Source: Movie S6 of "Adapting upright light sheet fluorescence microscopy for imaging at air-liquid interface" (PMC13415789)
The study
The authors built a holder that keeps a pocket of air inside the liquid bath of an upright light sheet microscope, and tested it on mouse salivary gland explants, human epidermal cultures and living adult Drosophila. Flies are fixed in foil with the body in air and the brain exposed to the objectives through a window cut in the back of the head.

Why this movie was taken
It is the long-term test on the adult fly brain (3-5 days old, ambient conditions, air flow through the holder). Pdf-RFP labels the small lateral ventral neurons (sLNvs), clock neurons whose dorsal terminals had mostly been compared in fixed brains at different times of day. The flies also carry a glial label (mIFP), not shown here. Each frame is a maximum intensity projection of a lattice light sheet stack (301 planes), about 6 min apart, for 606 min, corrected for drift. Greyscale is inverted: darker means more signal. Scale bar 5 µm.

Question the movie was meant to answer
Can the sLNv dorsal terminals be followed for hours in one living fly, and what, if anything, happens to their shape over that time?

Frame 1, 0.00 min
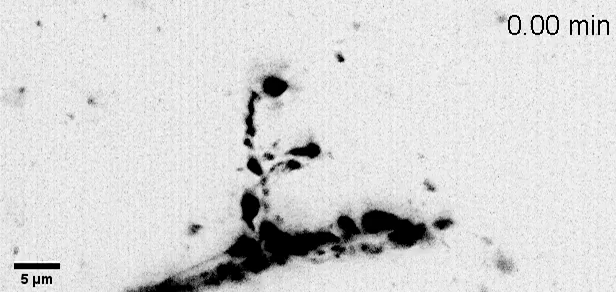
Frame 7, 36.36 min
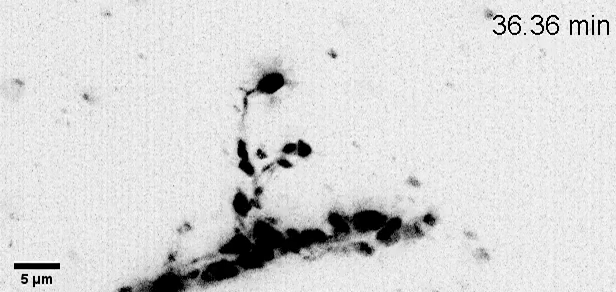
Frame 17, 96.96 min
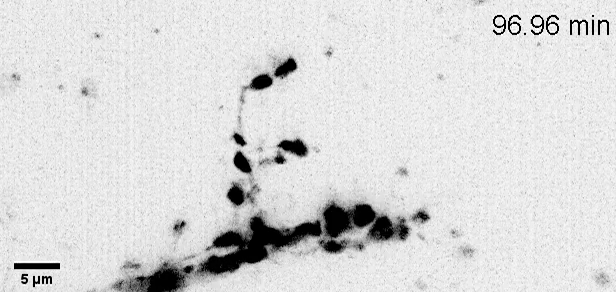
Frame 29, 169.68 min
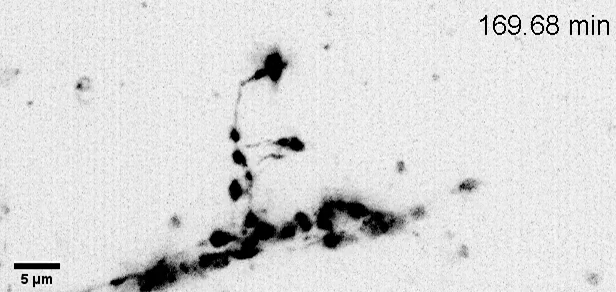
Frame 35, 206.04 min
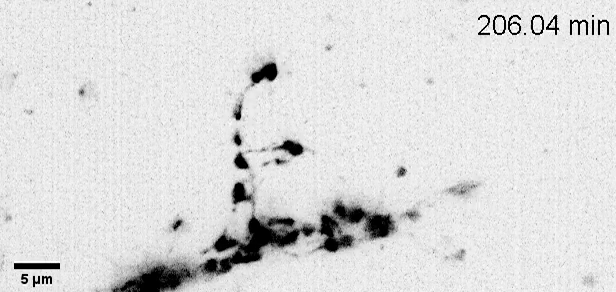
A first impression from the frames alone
Arbor size in RFP can change through filling and emptying of a lasting skeleton. Frames show: the lower twig and its slanting thread toward the basal varicosity are visible at 0-30 min, mostly empty by 170 min, then reappear along the same path around 224-242, 339, 533 and 588 min. The branch therefore seems to persist while hardly visible. Known: cytoplasmic fluorophore signal scales with local volume, so sub-resolution necks can drop out. Inference: some of the day-night difference scored in fixed brains as spreading or retraction could be redistribution of cytoplasm into or out of existing branches. The movie cannot show this for the daily rhythm itself.

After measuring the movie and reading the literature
Clock-neuron twig flickers in and out of view
In one living fly, a side twig of a clock-neuron ending repeatedly loses and regains visible stretches along nearly the same line, so a cell-filling red dye can miss thin connections, although the movie cannot tell emptying from withdrawal and regrowth.

The test this claim needs, a membrane label beside RFP, does not exist in this material. One fly, one twig and one thread can be examined, in one projection; Movie S5 is a single time point. The first reader proposed that cytoplasm drains from and refills a lasting skeleton.

After registration to the boutons, the twig and its slanting thread prove to be separate lines about 1 µm apart. At 224-242 min only the thread returns; at 339 and 533 min only the twig. The twig is not emptied as a whole: its bouton persists and its distal part, averaged along its length, exceeds background in 101 of 101 frames. A proximal gap of about 1.2 µm is visible in 72 frames and the thread in 57. The changes do not follow sharpness or total brightness.

Two findings favour a persisting twig with an unseen neck. Isolated beads sit on the path with dark stretches on both sides in 6 of 101 frames, none in the control paths; a looser limit gives 17, with up to 2 in a control. A bead must be attached somewhere, so RFP is probably missing a real connection then. And a filled path runs from the lower-left stalk bouton across the stalk to the twig in 1 of 101 frames, frame 57.

Two tests went the other way or found nothing. Averaging 40 dark frames reveals no clear trace in the proximal gap and none on the thread. Boutons do not lose what the neck gains, although saturation weakens that test. Regrowth over 1.2 µm fits within 6 min, so the thread in particular may be a filopodium. I put a lasting neck at 55% for the twig gap and 40% for the thread; the mechanism is untested.

The source paper reports only extension of another process (Fig. 4c, text, supplement). The marker argument is largely in print: PMC13561074 shows thin protrusions of these terminals with membrane GFP but no Pdf-RFP, and negligible day-night change with membrane GFP, although adding that label abolishes the rhythm in RFP too, so the authors blame the reporter. PMC2270325 first found the rhythm with membrane-tethered GFP. Minute-scale axon inflation and constriction are known in zebrafish (PMC12114523).

What is left as new is a modest live example: RFP visibility of a terminal neck changes within 6-12 min while the twig's bouton stays. It says nothing about the daily rhythm. The deposited raw stacks could test for residual signal below the display limit.

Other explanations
A. Retraction and regrowth along a guided path: about 30% for the twig gap, 45% for the thread. For: no residual signal on the thread in dark frames; visible reach from the bouton varies between 0.3 and 2.9 µm, with median step 0.22 µm per frame, and 1.2 µm in 6 min is ordinary for filopodia (established knowledge); sLNv boutons bear filopodia (PMC13561074). The twig bouton lies by the upper tip bouton and could hang from it, leaving the proximal piece dangling (inference). Against, for the twig: bouton and averaged distal part never leave; isolated beads.
B. Optical, motion or processing dropout (within-stack motion, Richardson-Lucy, projection, compression): about 15% as main cause. For: it suppresses dim thin lines and could also make the dark breaks beside beads; frames 15, 18-22 look blurred. Against: no correlation with sharpness or brightness; thread runs of 13 and 18 frames; neighbouring lines nearly independent (rho -0.10 to 0.28).
C. Packets of RFP-bearing material in the neck: compatible with the best explanation. For: isolated beads, bead on the upper neck at frames 37-41. Against: 6-min sampling gives no track.
D. Another sLNv axon crossing in projection: not excluded with one colour.

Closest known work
Nearest: PMC13561074 (opened), Open Biol 2026. Same: Pdf-RFP in adult s-LNv terminals; ex vivo thin protrusions carry CD8::GFP but are 'not filled with cytoplasmic RFP', probably too little cytoplasm. It also ran the marker comparison, fixed, at ZT2 and ZT14: RFP and PDF show the rhythm, CD8::GFP negligible change. Adding CD8::GFP abolishes the rhythm in RFP too, so the authors infer that the membrane reporter disturbs remodelling. Left as new: the change of RFP visibility over time in one live twig.
PMC12114523 (opened): live zebrafish sensory axons, membrane label; travelling pearls, focal inflation and deflation, reappearing constrictions over minutes. Differs: embryo, other neuron.
PMC2270325 (opened): sLNv rhythm found with membrane-tethered mCD8-GFP, fasciculation favoured; counts against explaining the whole rhythm by filling.
PMC13202839 (opened): vesicle circulation and capture in sLNv terminals ex vivo; bears on packets, not calibre.
PMC11706780 (not opened, search result): nanopearled axons, thin cable about 60 nm.

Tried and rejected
Against my reading: averaging dark frames for a hidden skeleton gave nothing clear in the proximal gap and nothing on the thread; no mass exchange. A first correlation of distal-neck brightness with lower-left bouton area (-0.39) did not hold with masses and circular shifts (-0.11, p 0.29); rejected. My statement that the twig never empties holds for the length average only: local breaks occur near the bouton, and I narrowed it. The bead count depends on the dark limit (6, 17, 19 of 101 with bright limit 25; up to 3 false hits in one control). Global flicker and focus as main cause were tested and not supported. The first thread path was 2-3 px off centre (re-centred). 'On' criteria differ between checks.

